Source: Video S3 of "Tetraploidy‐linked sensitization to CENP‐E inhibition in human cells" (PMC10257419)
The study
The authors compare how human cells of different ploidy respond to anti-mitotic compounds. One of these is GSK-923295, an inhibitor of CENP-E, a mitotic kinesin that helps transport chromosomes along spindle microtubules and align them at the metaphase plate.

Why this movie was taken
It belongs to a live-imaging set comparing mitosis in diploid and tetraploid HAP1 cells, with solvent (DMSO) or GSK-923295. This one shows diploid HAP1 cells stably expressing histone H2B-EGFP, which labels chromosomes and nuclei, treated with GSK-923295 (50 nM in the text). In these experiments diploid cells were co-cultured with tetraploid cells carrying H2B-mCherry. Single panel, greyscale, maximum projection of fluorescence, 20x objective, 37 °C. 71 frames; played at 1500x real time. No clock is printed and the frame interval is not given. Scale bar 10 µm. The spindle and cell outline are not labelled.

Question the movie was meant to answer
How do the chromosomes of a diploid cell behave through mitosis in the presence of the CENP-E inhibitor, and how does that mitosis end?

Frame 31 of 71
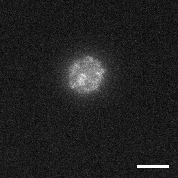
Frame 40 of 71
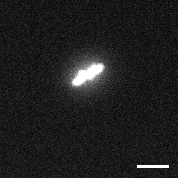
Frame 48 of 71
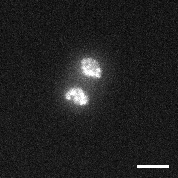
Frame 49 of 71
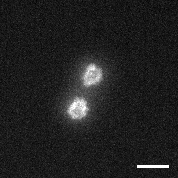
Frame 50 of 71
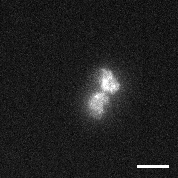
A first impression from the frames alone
Plate tumbling stops at about the time the last off-plate chromosome disappears. Seen: the plate switches between edge-on (13, 25, 29) and disc or tilted views (15, 19, 23, 31, 35, 37), often within one or two frames. From 38 to 47 it stays edge-on and turns only within the image plane. A discrete off-plate H2B-EGFP body is clear at 29, was noted at 34, and is absent in the edge-on views from 38. Known from other human cells: Plk1 at poles can lower cortical LGN, NuMA and dynein. Inference: a chromosome parked at one pole may unbalance cortical pulling, and the axis settles once it congresses. The reverse is possible: a steadier spindle could help the last chromosome congress. Passive cell rolling that stops on adhesion would look the same. The inhibitor-treated tetraploid cell, which kept an edge-on plate with polar chromosomes present, counts against polar chromosomes being sufficient.

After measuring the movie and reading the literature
Spindle tilting ends near last chromosome's alignment
In one drug-treated cell the chromosome plate stopped tipping in and out of the image plane within four frames (about 20 minutes) of the last stray chromosome joining it, but a second cell settled with strays present and a third tipped with every visible chromosome aligned, so a causal link is not shown.

Whether losing the last stray chromosome steadies the spindle cannot be tested here: neither spindle nor cell outline is labelled, and only one diploid cell with the CENP-E inhibitor was filmed. Two of the five other movies speak against the idea.

What is seen in that one cell is real. For about 150 minutes its chromosome plate flips between edge-on and face-on views. Over the last ten frames before anaphase it stays edge-on, the outline ratio going from 0.73 (sd 0.18) to 0.54 (sd 0.04). A shuffle test puts so quiet a stretch anywhere in the trace at p=0.025, but a two-state model gives 0.16 for a ten-frame edge-on run anywhere. The plate still turns within the image plane, by up to 47 degrees per frame. A body off the plate is detected in 12 of 12 edge-on frames up to 34 and in 0 of 10 from 38 to 47. Frames 35 to 37 are tilted and hide the moment of its loss, so the order of events is unresolved.

The inhibitor-treated tetraploid cell settles too: 27 of 28 frames edge-on (29-56), with strays still near its poles in all 11 frames viewed from that stretch, and later it lies face-on. A tetraploid cell held by MG132 with an aligned plate tips to a disc at frames 22-23. So, in these two cells, losing every stray was not needed for settling and full alignment did not prevent tipping.

Some measurements favour a link. The MG132 cell is tilted in only 3 of 25 frames. The tetraploid cell had more strays while tumbling than while settled (by eye). The paclitaxel diploid cell settles for its last ten frames as its plate becomes compact, which can be read either way. Both contrary cells are tetraploid and one has MG132, so an effect in diploids is not excluded.

My reading, at about 55%, is spells of turning and spells of stability in a rounded cell, one spell overlapping the end of alignment by chance or shared timing. This is inference.

The paper plots this very cell in Fig. 4B with edge-on plates and reports gradual realignment, then anaphase; tilting is not mentioned. Figs S5 and S6 do not add it. Misalignment together with spindle rotation was reported in HeLa cells given VEGFR inhibitors, and Tame and colleagues, not openable, link misalignment to spindle-positioning defects by title. Only the timing in one cell is left as new.

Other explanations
(1) Pole-parked chromosomes disturb cortical pulling through Plk1/LGN, relieved by congression: about 25% as a contributor. For: main-cell timing in 1 of 1; S6 mostly edge-on; fewer strays in settled S4; published link between misalignment and spindle positioning. Against as the whole cause: S4 29-56 and S6 22-23, 2 cells. Both are tetraploid, S6 has MG132 and another inhibitor, so diploids are not excluded. (2) Passive rolling of a weakly held round cell ending on re-adhesion: about 15%, and it overlaps the best reading. Centroid step does not change (2.4 px before, 2.7 px after), no support but no exclusion. (3) Steadier spindle helps the last chromosome in: about 5%. Frames 35-37 are still tilted and the body is gone by 38, so no steady phase before its loss was seen. (4) Strays being scorable only edge-on: explains the four-frame uncertainty, not ten edge-on frames in a row without one.

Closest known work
Nearest opened: PMC6320846 (passages read), HeLa S3 with VEGFR inhibitors. Same: strays near poles and plates turning out of the optical plane, with mitotic delay, in time-lapse. Differs: other drug and cell line, rotation described after alignment. PMC6240335 (passages read): Plk1 inhibition raises cortical dynein/NuMA/LGN and it cites Tame et al. 2016 for pole Plk1 lowering cortical LGN. Tame et al. 2016, 'Chromosome misalignments induce spindle-positioning defects' (PMC4772978): tried, not in the open collection; probably the true closest, and from memory it includes CENP-E depletion, untested here. PMC12193269 (searched): adhesion and shape govern spindle orientation. Left as new: only the within-cell timing of settling against last congression, in 1 cell.

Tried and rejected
Repeated frames, focus or bleaching as cause of the shape change: rejected. Missed stray in 38-47: rejected for bodies well clear of the plate, as the same detector scored 12 of 12 earlier edge-on frames above 5 SD; one within about 4 micrometres of the midline could be hidden. Centroid motion as a sign of re-adhesion: no change. The stray detector values for S4 are inflated by the bright plate and quiet background and are not used; presence in S4 rests on viewed frames. First S6 tracker merged a neighbour at 20-23 and 25; re-segmented. DMSO: S1 stays at 0.44-0.48 over four frames, S2 widens from 0.50 to 0.68 before anaphase with an aligned plate. The first reader's claim that the tetraploid plate stays edge-on holds only for 29-56.

